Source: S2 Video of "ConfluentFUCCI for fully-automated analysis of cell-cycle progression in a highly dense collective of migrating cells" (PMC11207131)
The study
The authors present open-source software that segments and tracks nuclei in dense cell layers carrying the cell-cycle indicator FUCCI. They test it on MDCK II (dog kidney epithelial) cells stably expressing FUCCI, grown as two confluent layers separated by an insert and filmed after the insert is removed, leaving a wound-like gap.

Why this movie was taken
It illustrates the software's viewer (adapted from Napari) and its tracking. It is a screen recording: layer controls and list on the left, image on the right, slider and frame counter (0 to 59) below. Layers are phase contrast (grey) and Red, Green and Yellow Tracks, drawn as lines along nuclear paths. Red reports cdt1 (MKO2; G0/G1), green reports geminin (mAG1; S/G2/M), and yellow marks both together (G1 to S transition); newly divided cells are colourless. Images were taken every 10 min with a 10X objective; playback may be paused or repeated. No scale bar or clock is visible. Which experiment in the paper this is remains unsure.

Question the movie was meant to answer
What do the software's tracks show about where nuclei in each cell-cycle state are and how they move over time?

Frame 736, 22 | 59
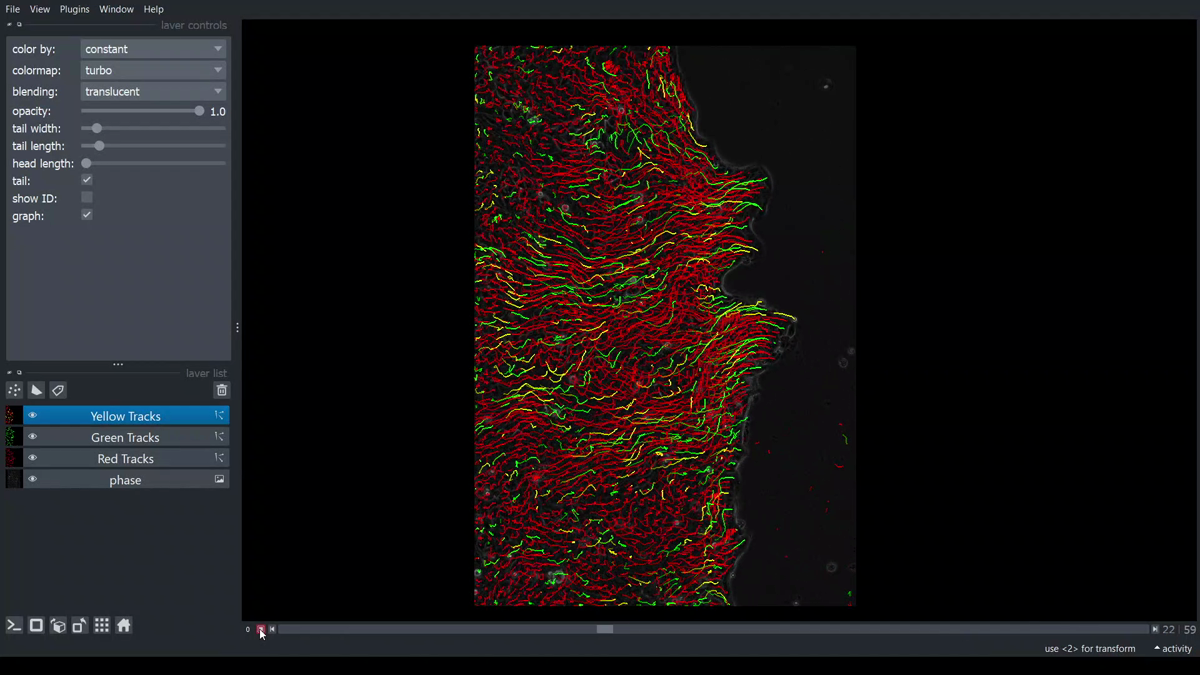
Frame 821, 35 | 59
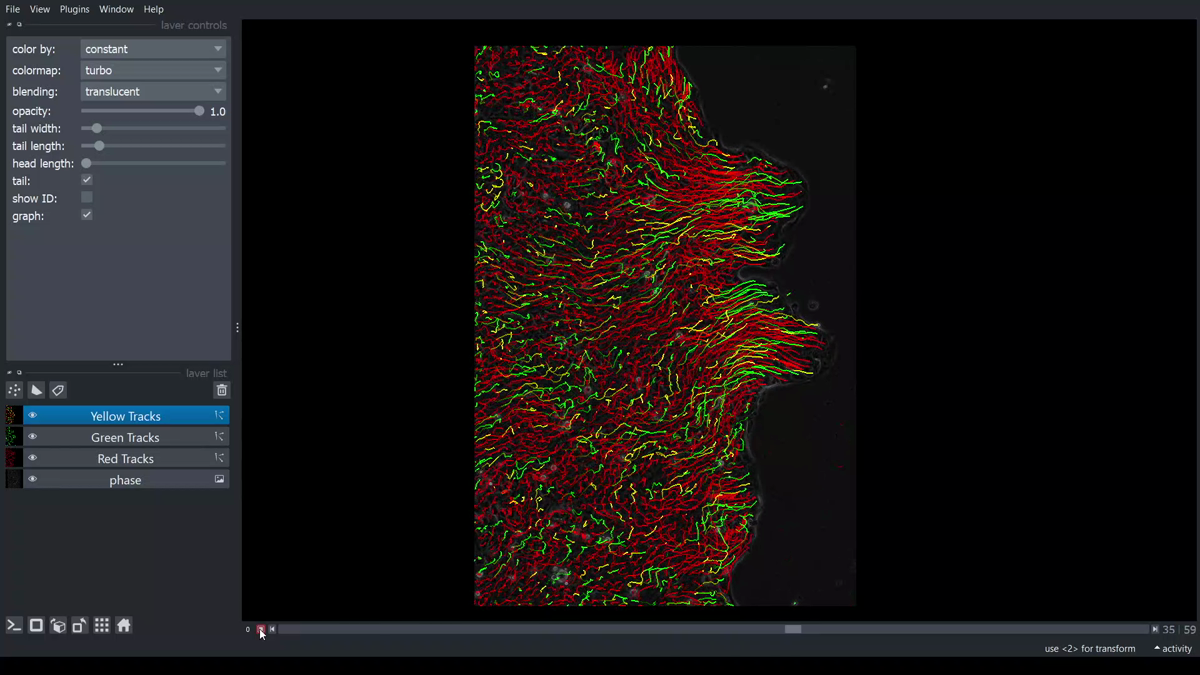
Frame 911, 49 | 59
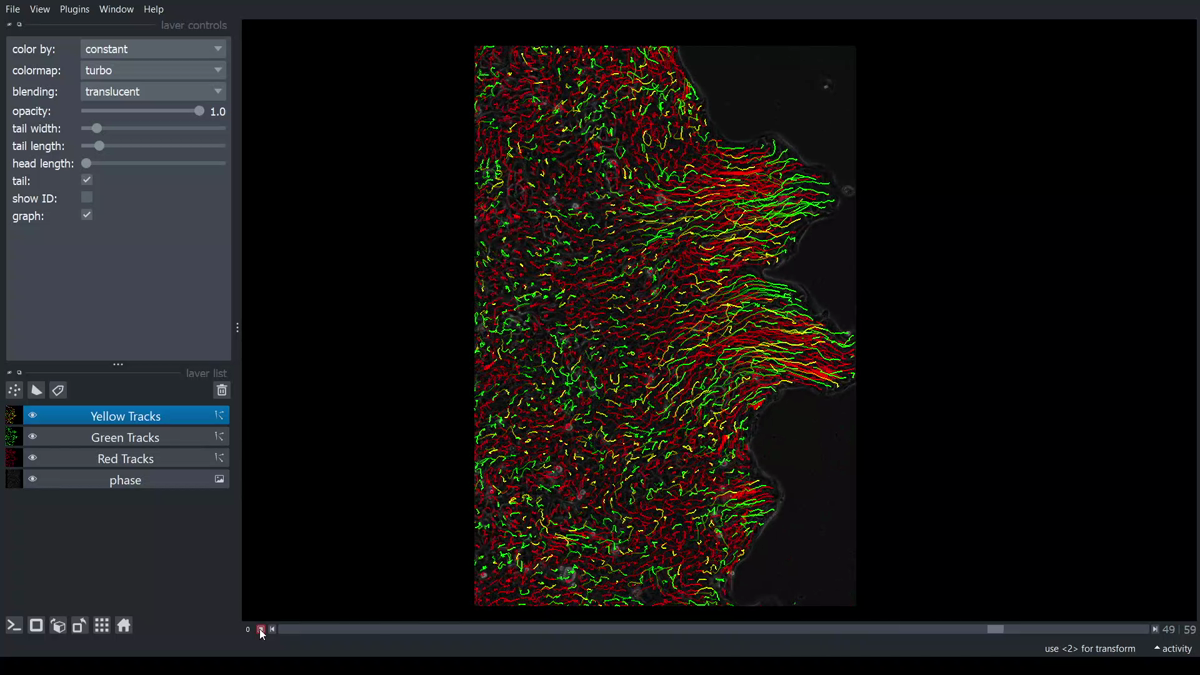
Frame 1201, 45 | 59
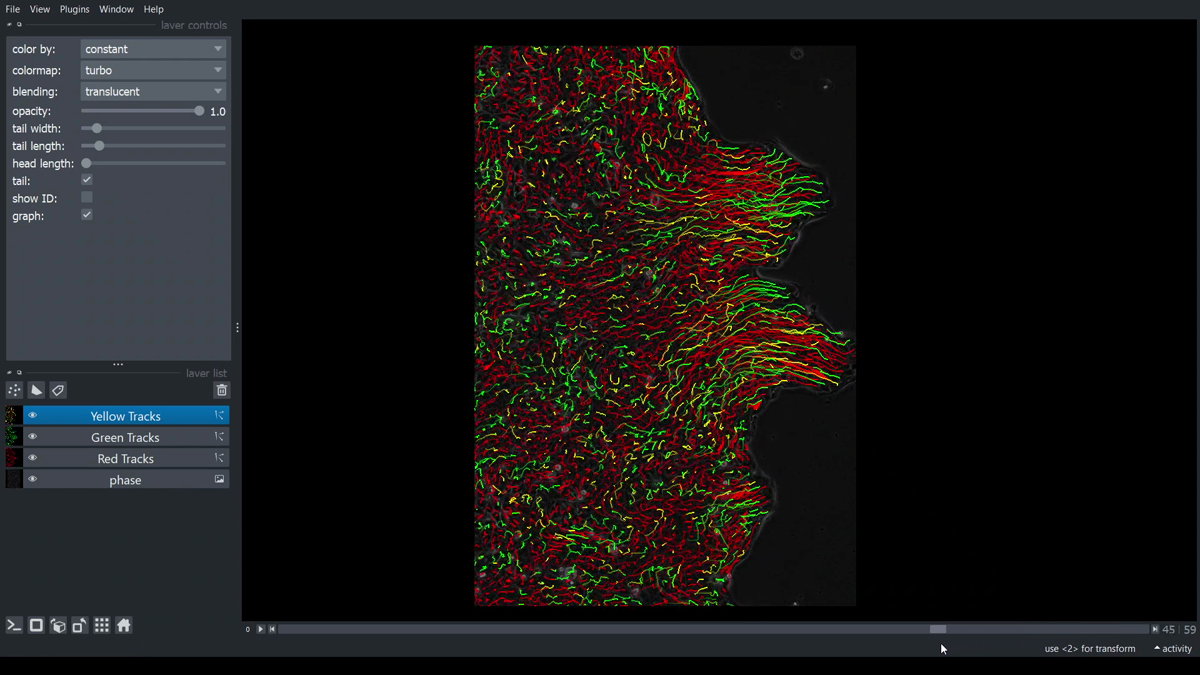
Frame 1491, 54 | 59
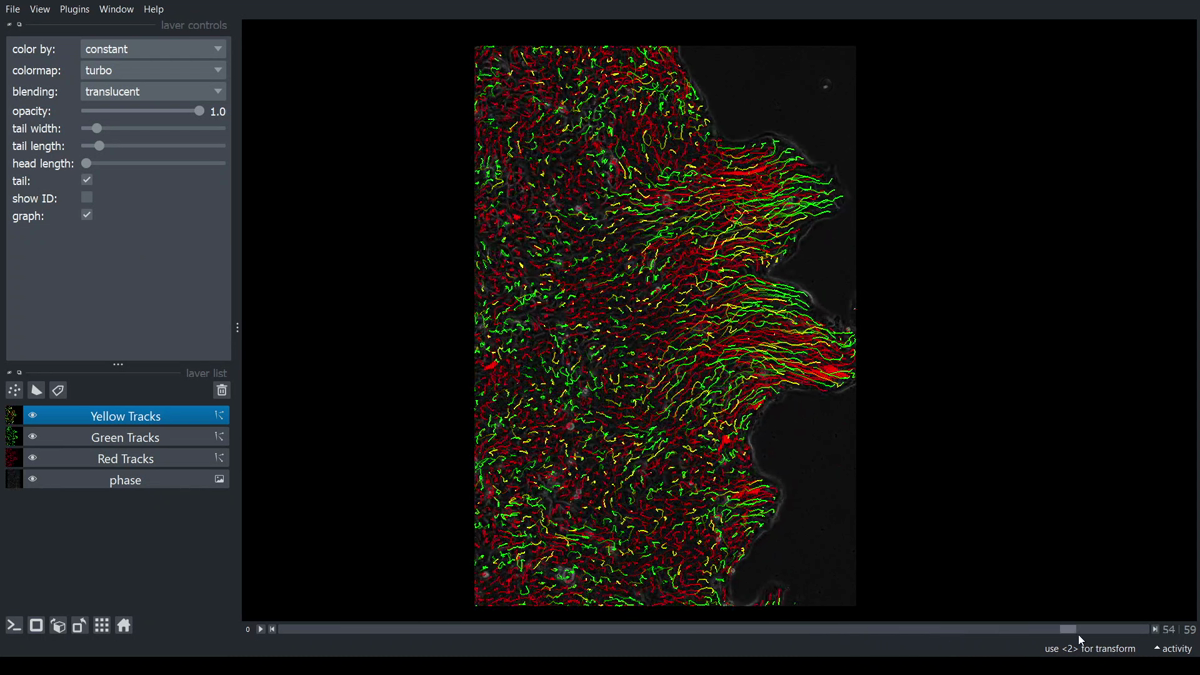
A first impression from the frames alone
Deep collective flow fades while the fingers keep advancing. Seen: by about time point 22, long parallel paths cross the middle of the layer. My notes put far-interior drift at about a third of its earlier pace by 30, judged on the newest segments so that fading old tracks do not create the effect. Both fingers continue outward. Known: pull can be relayed through junctions, and crowded sheets can relax outward. Inference: the outgrowth switches from sheet-wide flow, perhaps decompression of crowded cells, to traction generated at and near the fingers. An uncoupling this early, within one continuous outgrowth, is not explained by the background.

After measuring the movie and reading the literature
Deep tissue flow fades while fingers keep advancing
In one filmed sheet of kidney cells spreading into a gap, cells far behind the edge first stream toward the gap and then, after about five hours, nearly stop for a time while both finger-like bulges keep moving; earlier studies of the same cell line already describe such loss of flow in the interior.

The first reader saw deep flow fade while the fingers advanced. In this one field that is real. I recovered all 60 time points and found no stage drift. Velocity came from newly drawn track segments only, with colours pooled; synthetic tracks of known speed were recovered, slow drift being overestimated.

What cannot be tested comes first. There are no forces, no local density, no cut of a finger, and no second field; the other movie is a software demo. Cause is therefore open.

In the middle band, cells far behind the margin moved outward at 1.9-2.5 px per 10 min until about time point 26, at 1.2 by 26-32, and at about zero at 32-44. Both fingers kept about 80-100% of their speed over the same comparison. Far velocity at 32-44 was below its earlier mean in 6 of 6 strips. Three limits apply. The fall is later than the reader wrote: at 22 the interior was still fast, and at 26-32 it was about half, not a third. The early flow was weak in the top two strips. And by 44-55 outward motion had partly returned in the top and bottom strips, so a lasting stall is shown only for the middle. The phase image supports the fall in the interior but loses the fingers late.

In 4 of 6 strips slowing began near the margin and moved inward; in the top two it did not. Near-margin tissue then sped up briefly in 4 of 6. I read this as probably a backward-moving velocity wave, followed by loss of deep flow, at even odds for the wave itself. My first test used overlapping bins and looked stronger than it should.

The reader's switch from decompression to finger traction is only partly supported. The shift of motion toward the edge is seen. Net decompression is not: mean cell area falls (Fig 6C), and counts rise (Fig 5B), so crowding may contribute.

The paper shows this field in Fig 5A, and one late velocity field, apparently flipped, in Fig 6D, without comment or time course. All six figures were viewed; Fig S3 could not be displayed.

The biology is known. In expanding MDCK tissue a velocity wave reaches the centre and retreats, leaving a growing zone of low outward velocity while the edge keeps moving (PMC7498264). Backward waves and near-zero deep velocity are reported in MDCK strips (PMC5990758). What is left is a timing coincidence with fingers, seen once.

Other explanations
1. Crowding or jamming by proliferation: about 0.5 as a contributor, 0.15 alone. For: mean cell area falls and counts rise over 10 h (Figs 5B, 6C); Tlili et al. name jamming. Against: slowing starts near the margin in 4 of 6 strips, and far velocity partly returns late in two strips. Local density was not measured.
2. The reader's switch from decompression flow to finger traction: about 0.15. For: interior fades, fingers do not. Against: field-average cell area falls, so no net decompression is visible (local early stretch not excluded); margin tissue between the fingers also slows. Traction untested.
3. Artefact of fading tails, fragmented tracks or colour change: below 0.05. Newest segments, pooled colours, synthetic control. Remaining bias: a nucleus retracing its own tail is hidden, which would inflate late outward speed, not lower it.
4. Stage drift or playback: below 0.02.
5. Events left of the field (tissue end, insert wall): about 0.1, untestable.
6. Spontaneous large-scale fluctuation of interior flow unrelated to the edge: about 0.15. For: late partial return in two strips and no order in two strips. One field cannot exclude it.

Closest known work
Nearest: PMC7498264 (Heinrich 2020, opened by passages). Freely expanding MDCK tissues after barrier release: a velocity wave reaches the centre, then retreats and leaves a growing region of low radial velocity, with edge motion persisting and independent of the bulk. Same: cells, assay type, outcome. Differs: round tissues, hours to days, angular averages, not compared finger by finger; inward wave about 3 times edge speed.
PMC5990758 (Tlili 2018, opened by passages): MDCK strips, backward waves of slowing and speeding; velocity far from the front zero or sometimes negative; division leads to jamming. Differs: mitomycin, strips too narrow for fingers.
PMC4109844 (Zaritsky 2014, opened by passages): backward waves of acceleration and directionality in wound assays; directionality lost after the wave passes. Differs: HGF/SF focus, mainly other cells.
PMC6110746 (Vishwakarma 2018, opened by passages): leader territory limited by force-correlation length, about 170 um.
PMC7235313 (abstract only): model of polarisation wave from the edge.
Left as new: only the side-by-side timing of interior stall and finger advance in one field.

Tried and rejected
Blob linking of track heads: its late values were erratic and, at full height, it still gave about 1.5 px/step in some far bins at t 45-52, against the claim; but it only keeps segments above a size threshold, so slow nuclei are dropped. Not used. Phase flow without static removal: zero-locked. Lag-3 correlations late: weak peaks, ignored. Overlapping-bin wave test: too optimistic, replaced by non-overlapping bins. Status-bar coordinates give native px, not micrometres. Vector maps contain outliers, illustration only. Regional nuclear density: not obtainable from track lines.

